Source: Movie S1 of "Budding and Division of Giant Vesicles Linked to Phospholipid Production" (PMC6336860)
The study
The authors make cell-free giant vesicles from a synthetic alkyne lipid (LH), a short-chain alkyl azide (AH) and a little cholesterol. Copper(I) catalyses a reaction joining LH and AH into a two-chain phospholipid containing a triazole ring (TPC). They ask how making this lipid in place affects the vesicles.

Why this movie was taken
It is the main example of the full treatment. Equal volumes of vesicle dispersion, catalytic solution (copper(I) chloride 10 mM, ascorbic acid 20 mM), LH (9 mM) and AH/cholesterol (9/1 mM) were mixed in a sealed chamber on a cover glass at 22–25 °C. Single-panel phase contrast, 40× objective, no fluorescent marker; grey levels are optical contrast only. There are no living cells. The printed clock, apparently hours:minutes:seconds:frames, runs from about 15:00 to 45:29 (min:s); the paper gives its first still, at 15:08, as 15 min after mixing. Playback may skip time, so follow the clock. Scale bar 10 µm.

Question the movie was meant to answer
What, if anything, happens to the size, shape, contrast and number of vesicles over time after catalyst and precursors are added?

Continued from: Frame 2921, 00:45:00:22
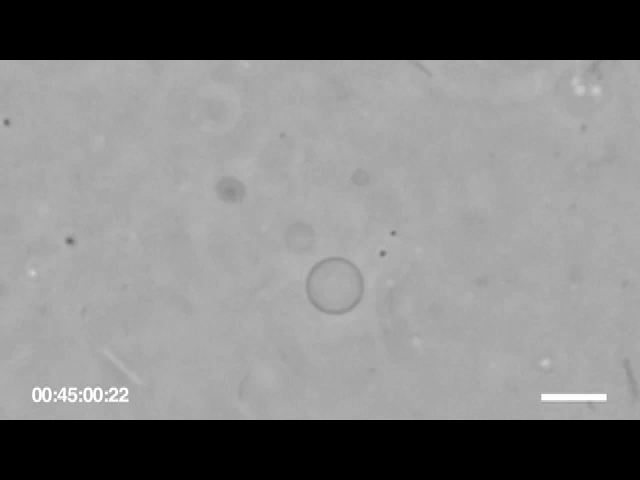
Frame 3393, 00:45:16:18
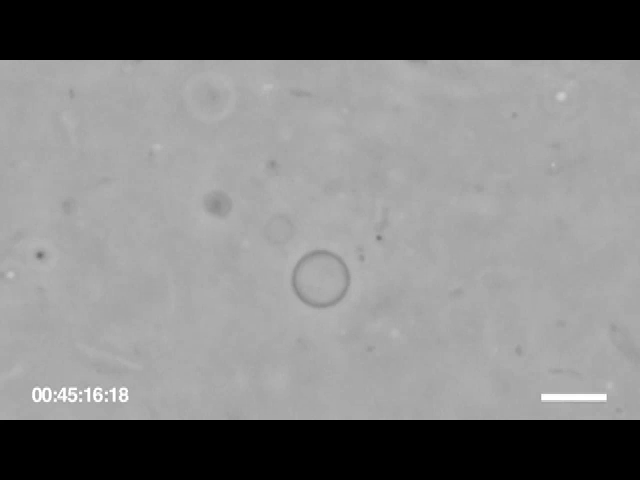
The two vesicles remain separate, closed and stable, with no regrowth, rejoining or new budding in these sixteen seconds, too short for TPC synthesis to add measurable area. The larger stays a smooth sphere about 8.3 µm across and the smaller a little over 4 µm, so neither shows spare membrane. Their centre distance wanders between about 9 and 11.5 µm without steady widening. Thermal motion of two free spheres would do this, and so would a slack tether.

The smaller sharpens as the larger blurs near 45:06 and into rings at 45:11, then the larger recovers its plain rim. They therefore lie at different heights, and the true gap exceeds the 3–5 µm seen here.

The dense bodies and particles move in differing directions. One dark particle meets the larger vesicle's rim for a moment near 45:15 and leaves again without joining it. Overlapping history and sizes fit one vesicle having become two daughters without obvious later growth, although the minutes in which the smaller one formed were not recorded.

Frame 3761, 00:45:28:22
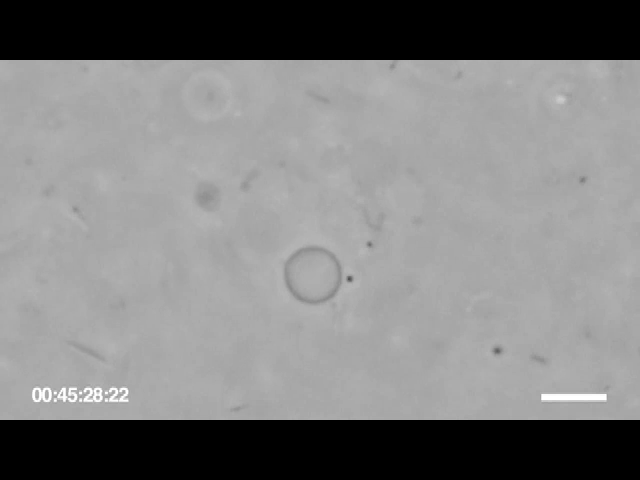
The larger vesicle ends the recording as a closed, stable sphere about 8.3 µm across, with no new bud or spare membrane, although twelve seconds is too short to reveal slow TPC synthesis. The smaller vesicle is intact too. It sharpens at 45:18 while the larger blurs, then grows fainter, nearly vanishing at 45:22 and returning weakly at 45:24. At 45:27 the larger one blurs into rings and the smaller is again a clear round outline, which disappears within half a second as the larger comes back into focus. Its fading therefore reports height, not bursting. It stays 9–10 µm from the larger one's centre, which neither proves nor rules out a tether.

A dark particle under 1 µm wide meets the larger vesicle's rim near 45:26 and again just after 45:28, briefly resembling a tiny bud, but lies clear of it in between and by the last frame of this interval. It is probably free lipid moved by thermal motion, and it neither fuses nor lastingly deforms the membrane. Division into two stable vesicles therefore remains the best-fitting account, though the smaller one's formation was not recorded step by step.

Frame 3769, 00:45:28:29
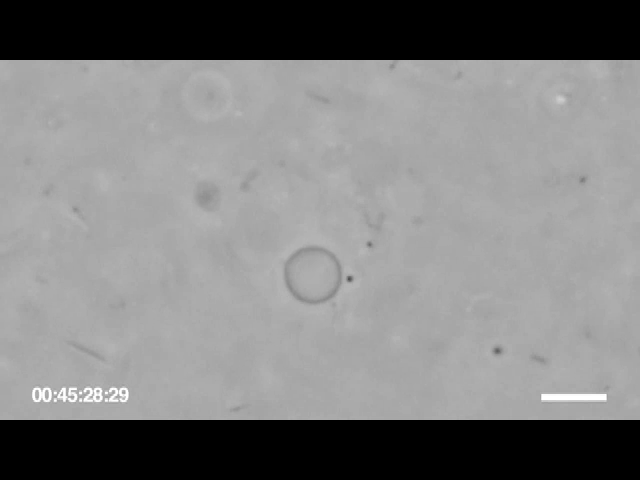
The larger vesicle shows no response in this final quarter-second, remaining a closed, smooth sphere about 8.3 µm across. That is far too short for TPC synthesis to add visible membrane. Neither it nor the small particle beside it moves detectably, and the particle stays just clear of the rim, consistent with free lipid. The smaller vesicle is out of view while the larger is in focus, as expected from their different heights; it was visible only about a second and a half earlier.

Over the whole recording the larger vesicle has not swollen but shrunk by about 5% in diameter while staying round. A sphere can lose volume and stay round only by giving up membrane as well, so this supports budding and division over docking and release. Linking it to TPC still needs controls lacking catalyst or precursor, because precursor uptake alone could also add area. Both vesicles are intact about 45 minutes after mixing.

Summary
These giant vesicles are closed lipid shells around water. Copper(I) joins LH to AH to make TPC, and added precursors could also supply membrane. If area outpaces enclosed volume, a sphere has spare membrane to deform or bud. From 15:00 to 16:48 the focused vesicle is a smooth sphere about 8.8 µm across. From 16:49 one side bulges, and by 16:51–16:52 it is egg-shaped, with a dome about 1.5 µm high that is still there at 16:59. After an unrecorded gap, at 22:07–22:22 a vesicle about 4.5 µm across sits on it, and the parent has shrunk to about 8.6 µm. The pair drifts and turns together at 24:00–26:09; by 30:06 the junction is narrow and the centres are at least the sum of the radii apart. Around 34:12–34:16 the centres move beyond contact, and by 34:29 a gap of 3–4 µm separates two closed spheres. At 45:00–45:28 the larger is a stable sphere about 8.3 µm across. The smaller, a little over 4 µm if the same one, fades only with focus and is seen intact at 45:27.

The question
Largely yes, for one vesicle. Shape: a sphere bulges, becomes a joined pair and ends as two spheres. Number: locally one becomes two, at 34:12–34:29. Size: the parent does not swell but shrinks about 5% in diameter, from 8.8 to 8.3 µm. By 30 minutes it has lost about 12% of its volume, and the smaller vesicle holds about that much. Since it stays round, membrane left it too, so budding and division fit better than docking and release. The step from dome to bud was not recorded. Contrast changes follow focus and show no clear change in contents or layers. In another recording from the paper, under the same treatment, an 11.3 µm sphere bulges, then shrinks to 9.0 µm as its bud grows to about 8.8 µm, with combined volume kept within about 5%, so the pattern is not unique. None of the paper's movies is described as a run without catalyst or precursor, so TPC is not shown to be the cause, and population numbers remain unknown.

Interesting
1. At 30 minutes the two vesicles together hold the original volume (within about 5%) in about 16% more membrane (roughly 12–22%). Area probably grew while little water entered. Moderate confidence: the diameters are consistent, but precursor uptake and TPC synthesis cannot be told apart. Track a membrane dye and a lumen dye from mixing, with and without copper.

2. Attachment lasts at least 12 minutes, then separation takes seconds. In light-switchable vesicles, a modest area gain with outward spontaneous curvature makes buds on thin necks (PMC6096984). Using its neck relation without the nonlocal term, spheres of these radii would close their neck at a curvature near 0.35 per µm, close to the 1/(2.5 µm) found there. Lipid added mainly to the outer leaflet could supply it; this is a guess. Bleach lumen dye in the bud: recovery would show an open neck. Optical tweezers could reveal a tether after separation.

3. A bright speck and other particles lie at or beside the bulging rim at 16:49–16:59. Lipid aggregates might deliver membrane locally and start a bud, but chance contact is equally likely: later particles touch the rim and leave. Label aggregates and membrane differently and look for lipid transfer before budding.

